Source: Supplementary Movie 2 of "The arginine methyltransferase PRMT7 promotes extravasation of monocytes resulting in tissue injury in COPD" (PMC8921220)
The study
The authors use patient samples, mice exposed to cigarette smoke and cultured cells to study how inflammatory cells reach the lung, and whether substances released by macrophages affect the alveolar epithelial cells.

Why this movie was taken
It belongs to a set of four live-cell movies of MLE12 cells, a mouse alveolar type 2 (AT2) epithelial line. Here the cells get RSL3 (250 nM in the methods), an inhibitor of the enzyme GPX4; the other three movies use conditioned medium from differently treated macrophages. Propidium iodide (1 µg/ml, shown orange) is in the medium; it enters cells whose membrane has lost integrity and stains nucleic acid, so cells that exclude it are not visible in this channel. Single field, 20x air objective, widefield fluorescence, 37 °C and 5% CO2. An opening label reads "AT2 cells treated with RSL3 over 24h". The frame interval is not stated; no clock or scale bar is visible in the frames seen.

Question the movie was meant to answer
Do AT2 cells take up propidium iodide during RSL3 treatment, and if so when and how many?

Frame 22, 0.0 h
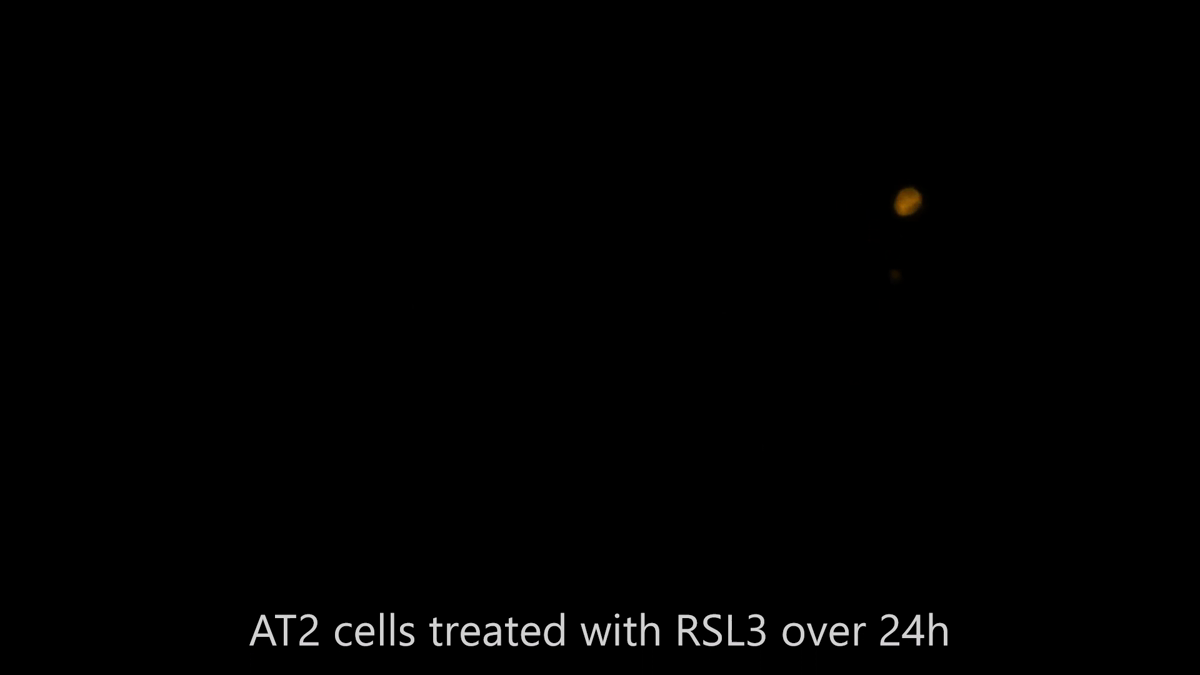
MLE12 cells stand in for the alveolar type 2 epithelium, which in the lung secretes surfactant and renews the alveolar lining. Like other cells, they carry polyunsaturated phospholipids that iron and oxygen can turn into lipid peroxides. GPX4 normally uses glutathione to reduce these peroxides to harmless alcohols before they spread through the membrane. RSL3 blocks GPX4, and in other cell types the unchecked peroxidation ends in ferroptosis, in which the plasma membrane loses its ion balance and finally ruptures. The movie asks whether and when these cells reach that last step. Propidium iodide reports only the membrane failure; it cannot show the peroxidation before it or, on its own, distinguish ferroptosis from other lytic death.

At the start, almost all of the epithelium in the field is presumably still sealed against the dye, although intact cells are invisible here and cannot be counted. One cell has already lost its barrier: its compact, rounded nucleus was stained in the movie's very first image, seven images earlier, and has been widening and dimming since. A much fainter, smaller spot nearby may be debris, a nuclear fragment or a cell just starting to take up dye. With so few positive, these are probably background deaths from culture or handling rather than a response to RSL3, though the delay between adding the drug and this frame is not given.

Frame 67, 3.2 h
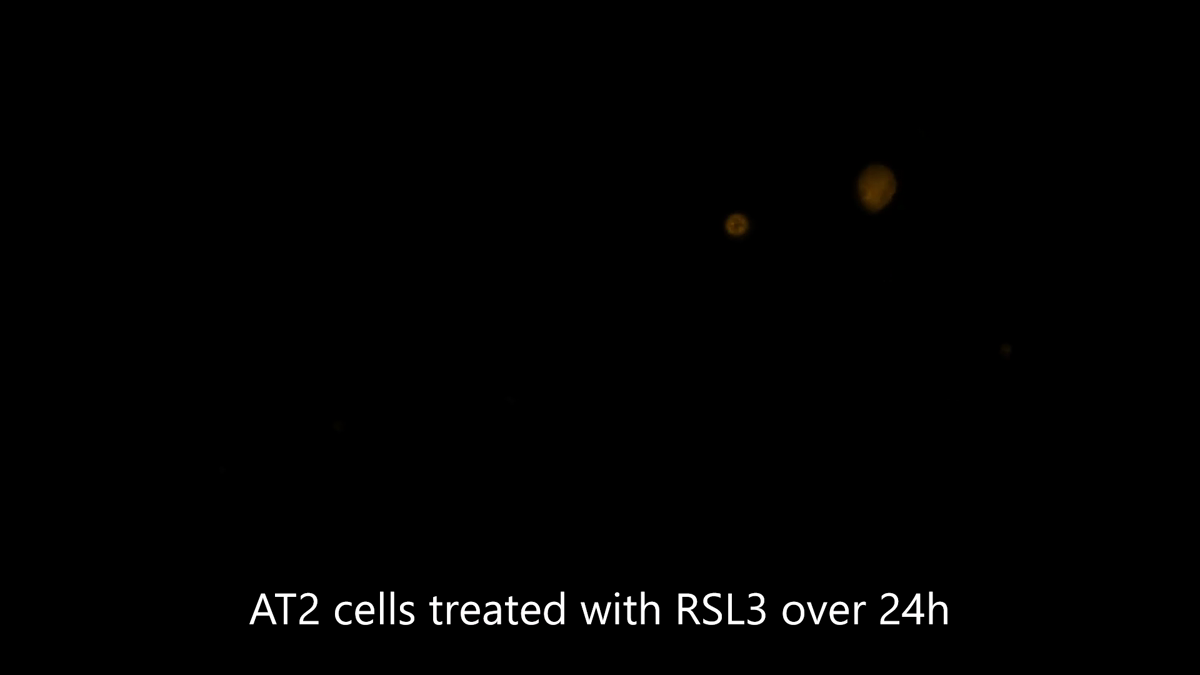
Most of the epithelium is probably still holding its membrane barrier about three hours into the recording, since only one more clearly stained body has appeared, at the very end of the interval. It is small and round with a stained rim and a paler, speckled interior, which suggests a shrunken nucleus with marginated chromatin. It could be a cell that has just ruptured or an already dead cell that drifted in, so it does not yet show a response to RSL3. Peroxides may be building up in the intact cells while other antioxidants, such as FSP1-generated ubiquinol or vitamin E, delay failure, but the dye cannot show this.

The first dead cell's nucleus has more than doubled in area while dimming to little over half its peak brightness, probably as its chromatin loosens and the dye spreads over a larger area, although lifting out of focus could contribute. Its total staining rises slightly, so bleaching is not what dims it. The faint spot beside it never brightened and is now gone from there, which favours debris over a cell taking up dye.

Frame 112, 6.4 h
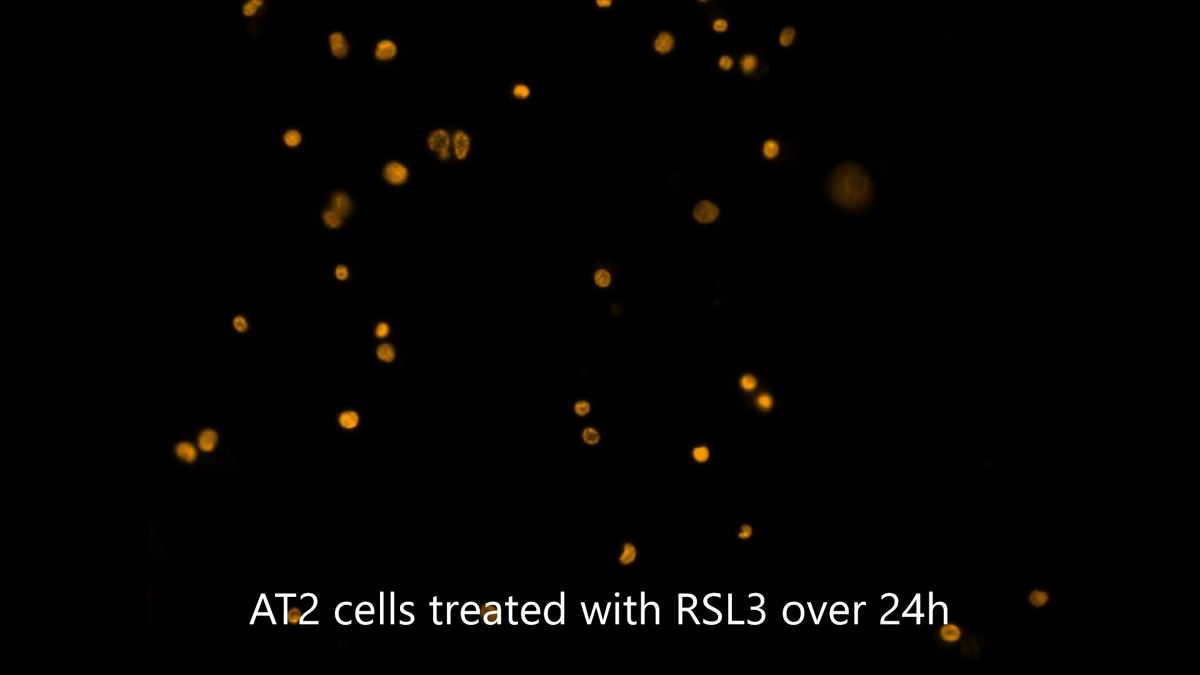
The epithelium has begun dying in numbers. After little change until about 3.8 h, stained nuclei rise from two to five near 4.2 h, about twenty at 5.3 h and roughly forty now, with a slower stretch before the latest jump. Most then hold position and stay stained, so these are lasting membrane failures rather than passing debris. The delay followed by acceleration fits GPX4 blockade, with lipid peroxides probably accumulating until backup antioxidants are overwhelmed at different times in different cells.

Cells go from excluding the dye to strongly stained between sampled frames, suggesting abrupt rupture. Most nuclei remain single bodies, some oval and speckled, others small and dense, which argues against widespread apoptotic fragmentation but does not prove ferroptosis. Some neighbours become positive together and others in succession; peroxidation may spread locally, as reported in other cells, but sister cells with similar sensitivity or chance could do this too. The earliest dead nucleus keeps widening and fading.

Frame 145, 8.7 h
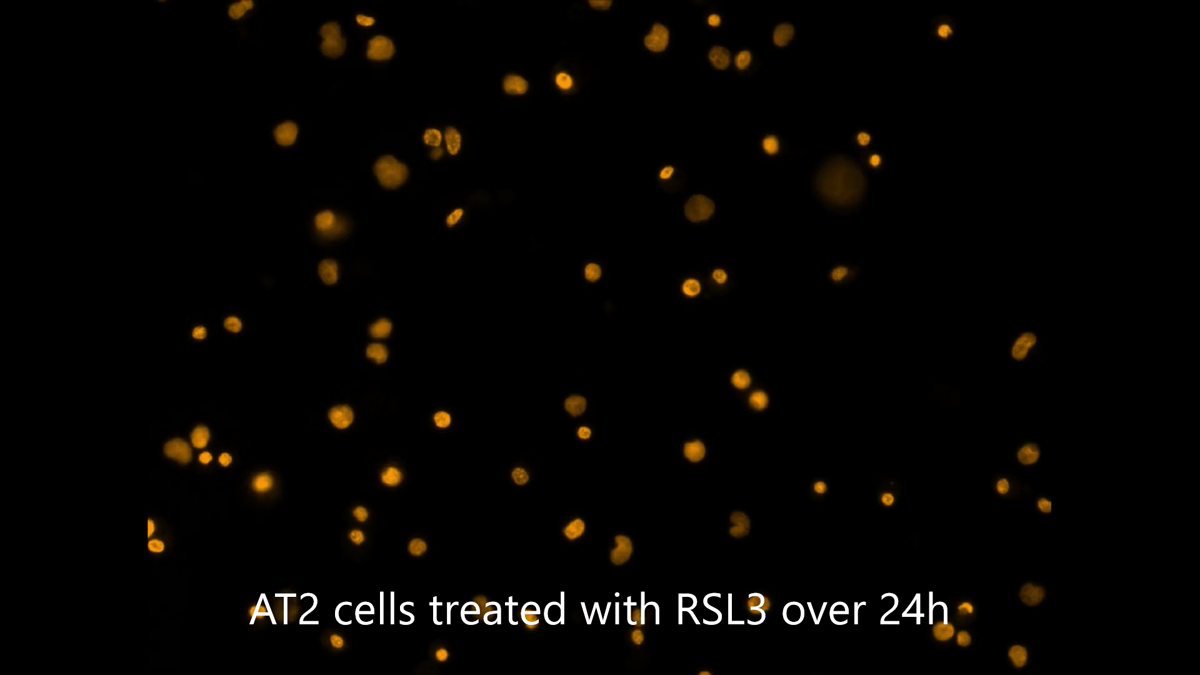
The epithelium keeps losing cells without a pause: stained nuclei roughly double, to nearly eighty, arriving a few at a time. They appear scattered across the field with no advancing front, so cells probably exhaust their peroxide defences individually. Several neighbours still turn positive as pairs, which fits either local spread or sister cells with matched sensitivity.

The dead nuclei now reveal a sequence. Two that stain beside an older pair start pale and speckled, then shrink into dense, bright bodies within about an hour, probably as chromatin compacts once ions flood the ruptured cell. Older nuclei instead widen and dim, and at least one shrinks first and swells later, as expected if chromatin loosens and degrades after death. The oval and dense forms noted earlier are therefore probably stages, at least in part, rather than different kinds of death.

Dye entry is not always abrupt: one cell brightens over several frames, perhaps through smaller initial membrane lesions.

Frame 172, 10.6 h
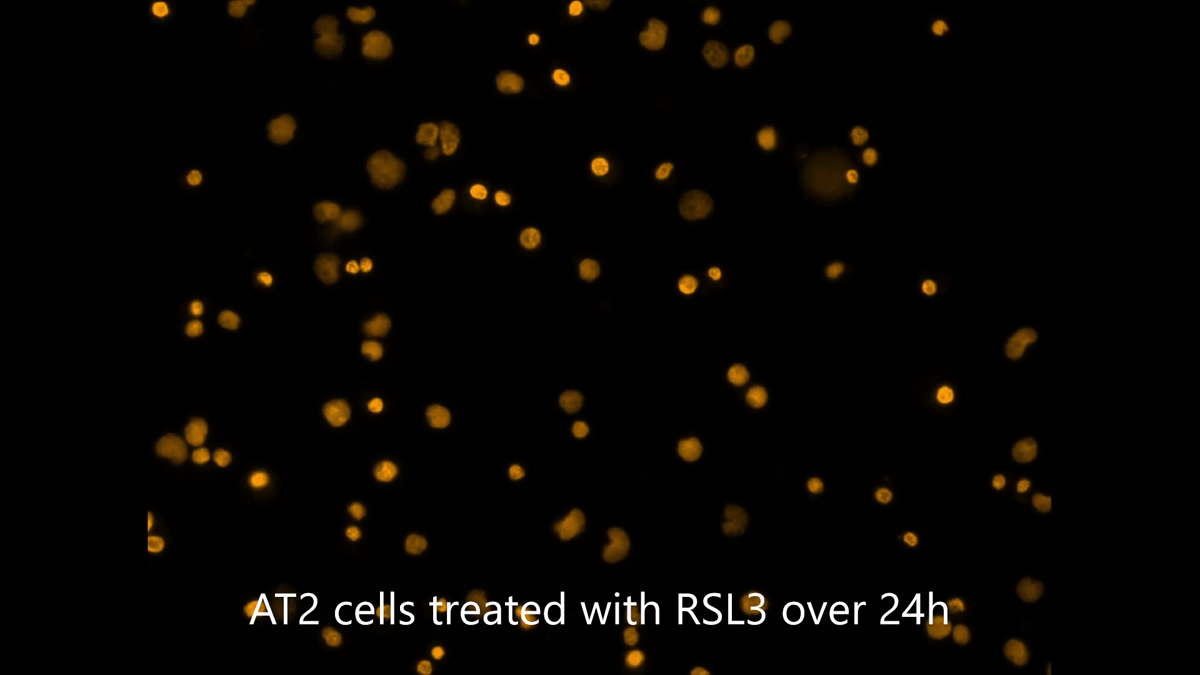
The epithelium keeps dying at nearly the same pace until about 10 h and only then slows: most of the twenty or so cells that stain in this interval do so in its first 1.3 hours, with only a handful in the last 0.6, bringing the total to around a hundred. The most peroxide-sensitive cells may by then be spent, or fewer intact cells may remain; invisible survivors leave this open.

Several cells leak before they fail outright. Barely visible haze at 8.7 h marks sites where a pair, a single cell to its left and another at the far right later stain strongly, in the last case by 9.3 h. This probably reflects a little dye entering through small membrane lesions and binding cytoplasmic RNA, though autofluorescence or defocus could contribute. Abrupt rupture may thus, in some cells, end a faint, slower leak; most others show no detectable haze before they stain.

In that pair, one cell is bright at 9.7 h while its partner is dim, catching up by 10.0 h. Another pair stains together, speckled, then compacts within about 40 minutes, while older nuclei widen and dim, supporting the shrink-then-swell sequence.

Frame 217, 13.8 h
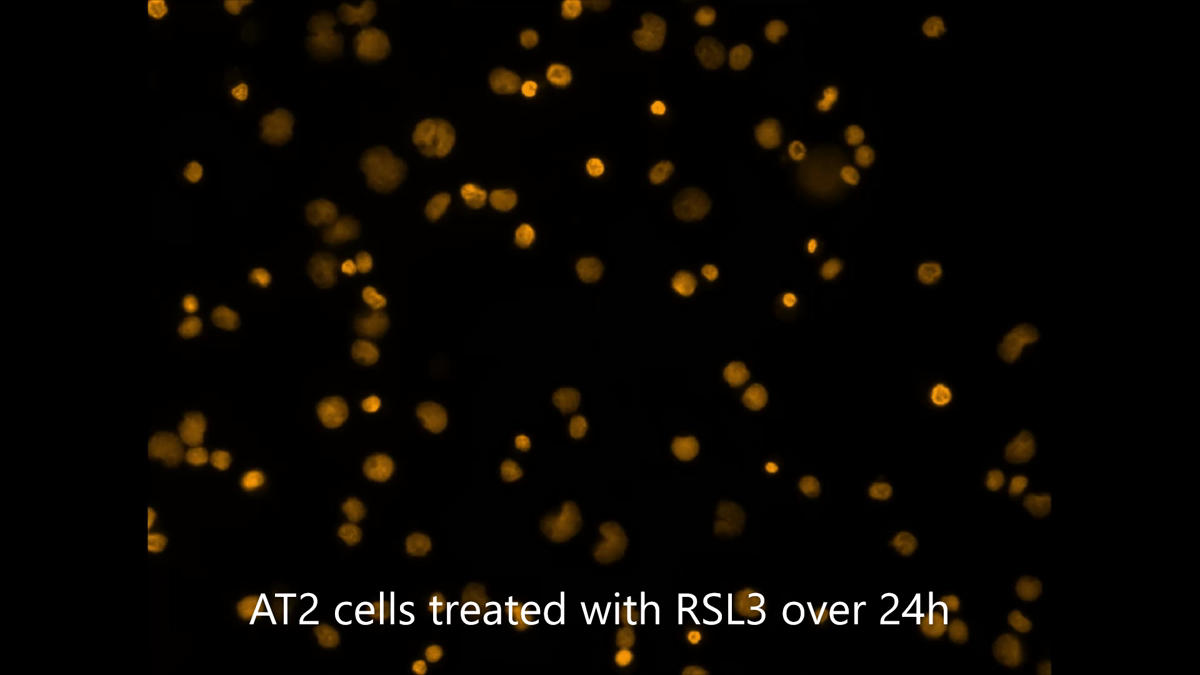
The epithelium is still losing cells, but the wave of death is clearly waning: about a dozen more nuclei stain in just over three hours, roughly four an hour against about ten before. This firms up the earlier suspicion of slowing. The remaining cells may have stronger peroxide defences, the RSL3 may be used up, or few intact cells may be left; the dye cannot tell these apart. New deaths remain scattered, including among older dead nuclei, so there is still no front.

Faint haze again precedes failure at some sites: one upper-central cell is barely visible at 12.2 h and densely stained by 12.7 h. Two new hazy patches may be leaking cells, or simply defocused material.

One nucleus goes through the whole proposed sequence, speckled at 10.6 h, compact by about 12 h, then widening slightly. Many older nuclei swell and dim, and one neighbouring pair now overlaps, probably as chromatin decondenses after rupture.

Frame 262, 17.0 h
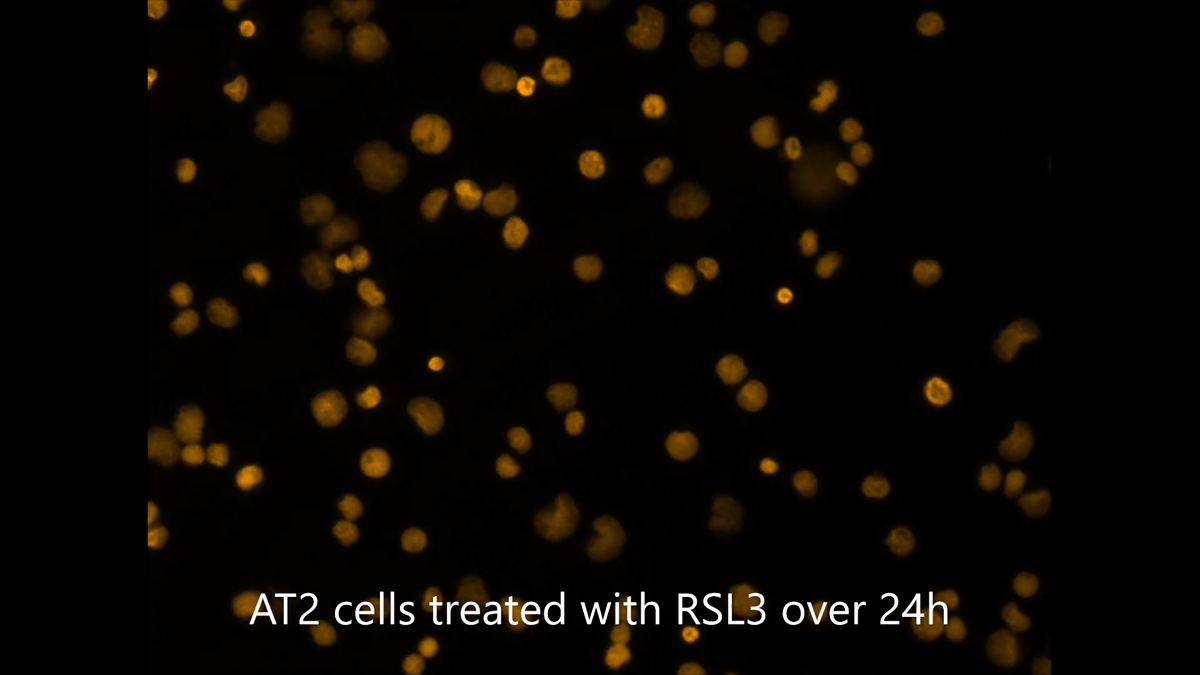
The epithelium has almost stopped losing cells: two nuclei newly stain within the field and a third at its left edge. That is about one an hour, down from four. The remaining intact cells, if any, may resist peroxidation, or the drug may be spent; the dye cannot say.

Both deaths inside the field occur where there was only faint haze at 13.8 h, supporting dye leakage before full staining. The left-central cell shows a speckled nucleus with a stained rim at 14.4 h, shrinks markedly by 14.9 h and stays small and dense to 17.0 h, so compaction follows dye entry here too. The other is already dense by 14.4 h. The cell at the left edge fails in place rather than drifting in: its nucleus appears speckled and rimmed at 16.6 h, where there had been only faint haze, and is smaller and denser by 17.0 h.

Among the already dead cells, several compact nuclei in the upper centre and right widen and dim, some with paler centres, consistent with chromatin loosening after rupture. Others remain dense, so this late stage varies in timing.

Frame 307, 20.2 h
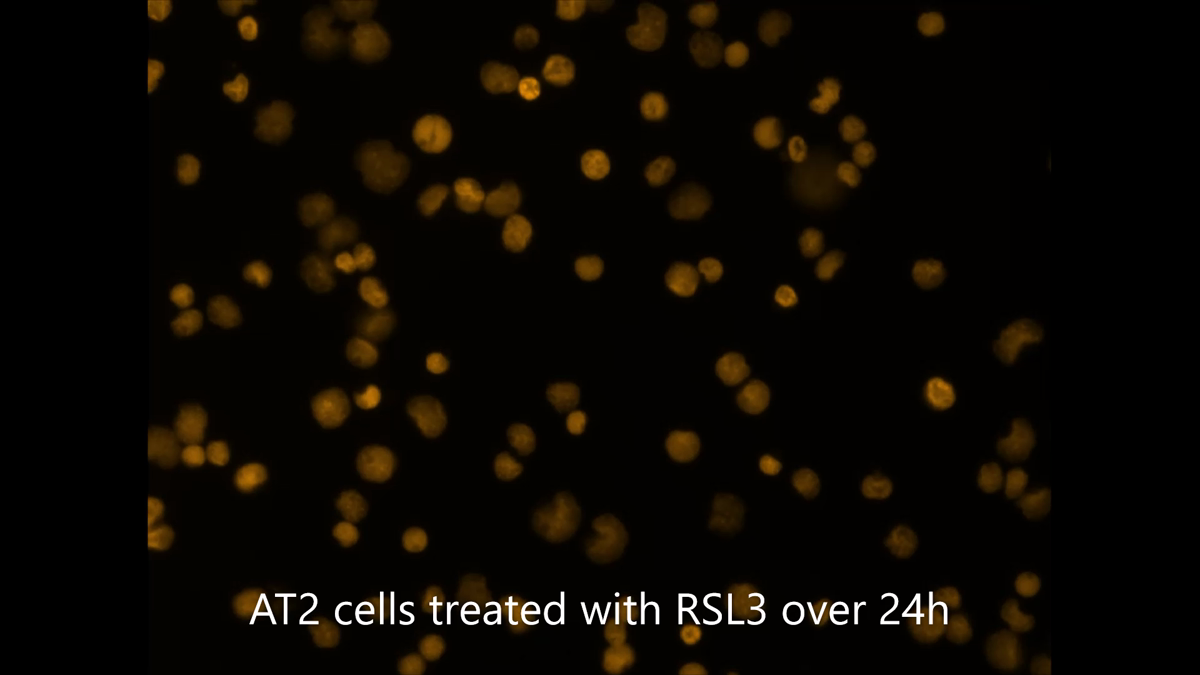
The epithelium has stopped losing cells within this field: no clearly new nucleus stains in just over three hours, so the wave of membrane failure has reached a plateau. Any survivors may have enough peroxide defence to outlast the RSL3, but a plateau would look the same if almost every cell were dead. The stained nuclei stay in place, so the dead cells are not visibly detaching or breaking up.

What continues is slow change after death. The left-central nucleus that stained at 14.4 h and compacted by 14.9 h now widens and dims gradually, completing the shrink-then-swell sequence. Small dense nuclei in the upper centre and right of centre do the same, the upper one becoming more mottled, probably as chromatin loosens or is digested. Total staining across the field does not fall, so the dye is being spread over larger nuclei rather than bleached.

The large haze among the upper-right nuclei is the first cell to die, followed continuously from the start; it is now far wider than any other nucleus and featureless. Chromatin loosening alone probably does not account for that size, so the body has probably also lifted out of focus.

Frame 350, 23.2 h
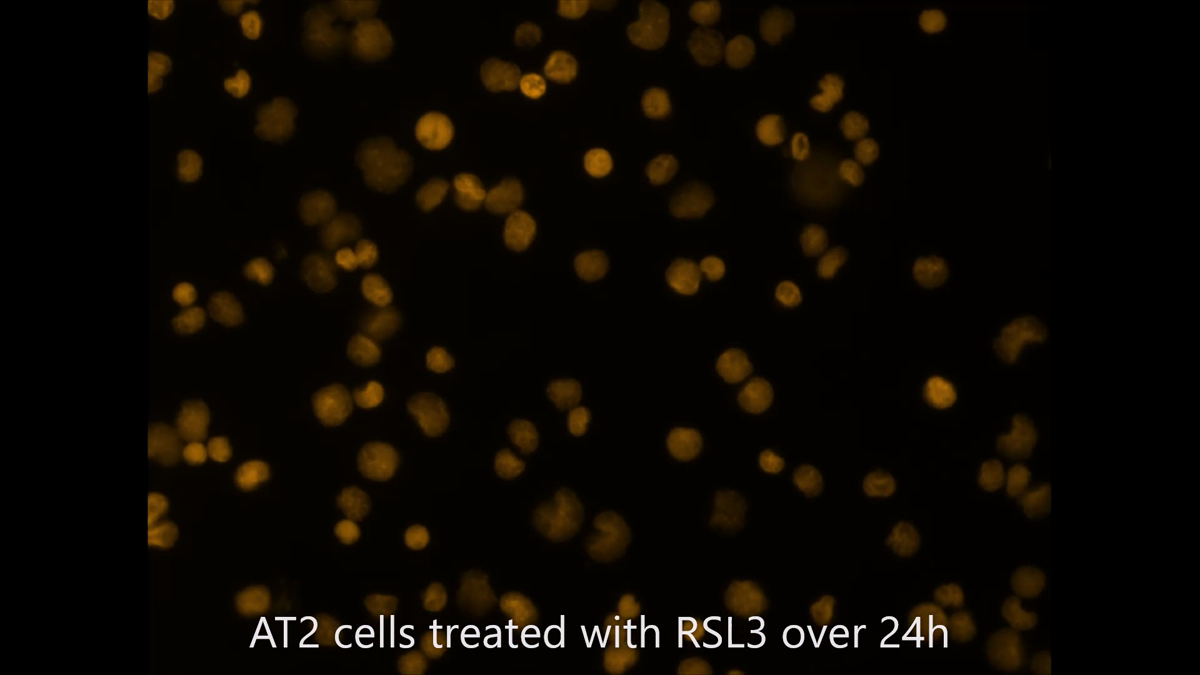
The epithelium stays on its plateau: no new nucleus clearly stains in another three hours, so membrane failure in this field was essentially over by about 17 h. Nuclei that now show along the lower edge were hidden by the caption and are not new deaths. One very faint, irregular speck is drifting debris rather than a late cell leaking dye: it first shows at 22.1 h some way above the left-central nuclei, shifts toward them and settles beside them by about 22.5 h, without brightening.

The dead cells keep changing slowly. A compact nucleus near the centre widens and dims, as does a small one right of centre, while the bright, rimmed nucleus at centre right loses its sharp internal contrast, probably as chromatin loosens or is digested. Most others barely change and stay in place.

Over the recording, then, dye uptake begins near 4 h, is steepest from about 5 to 10 h and reaches well over a hundred cells. The fraction killed, and whether lipid peroxidation killed them, would need a total cell count and a ferroptosis-inhibitor control.

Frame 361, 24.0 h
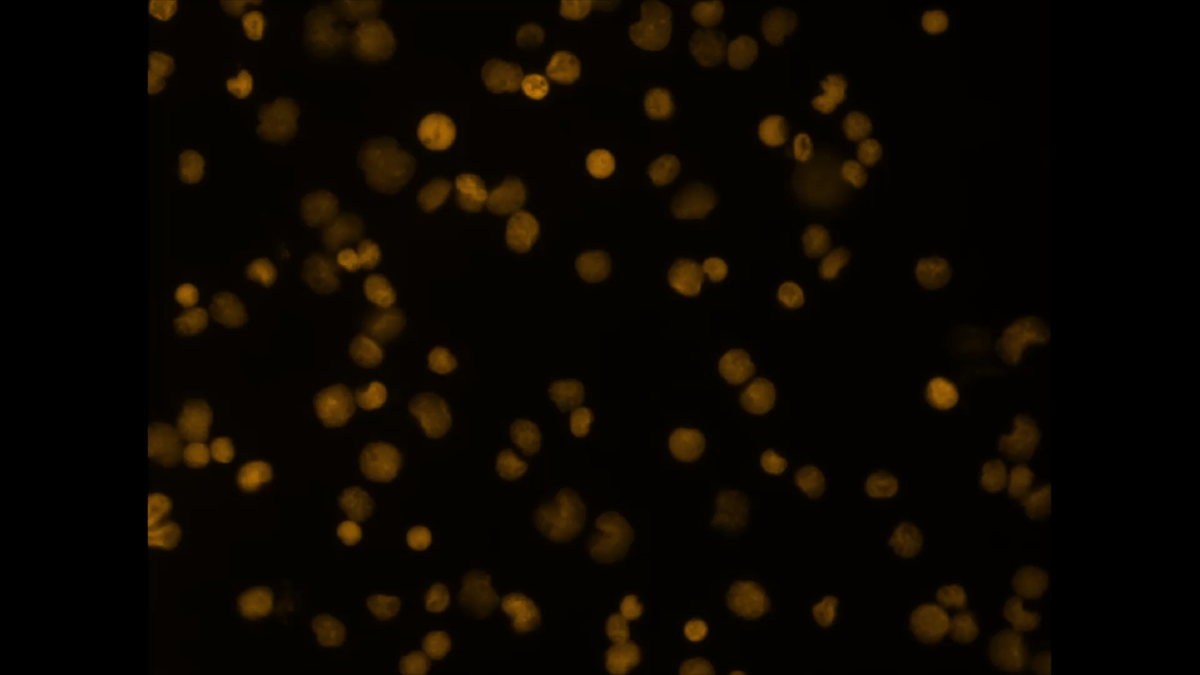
The epithelium ends the recording on its plateau: no nucleus newly stains in these last 0.8 h, and the additional nuclei along the lower edge were only covered by the caption. The dead cells keep their places and shapes, so after rupture their nuclei stay attached or trapped where they died, and any further chromatin loosening is too slow to see over this interval.

The faint speck that settled beside the left-central nuclei neither brightens nor sharpens, as expected of debris. A new, streaky haze beside the curved nucleus at the far right appears only at 24.0 h. It could be a cell beginning to leak dye, but its sudden, smeared appearance fits drifting, out-of-focus material better, and no later frame can settle it.

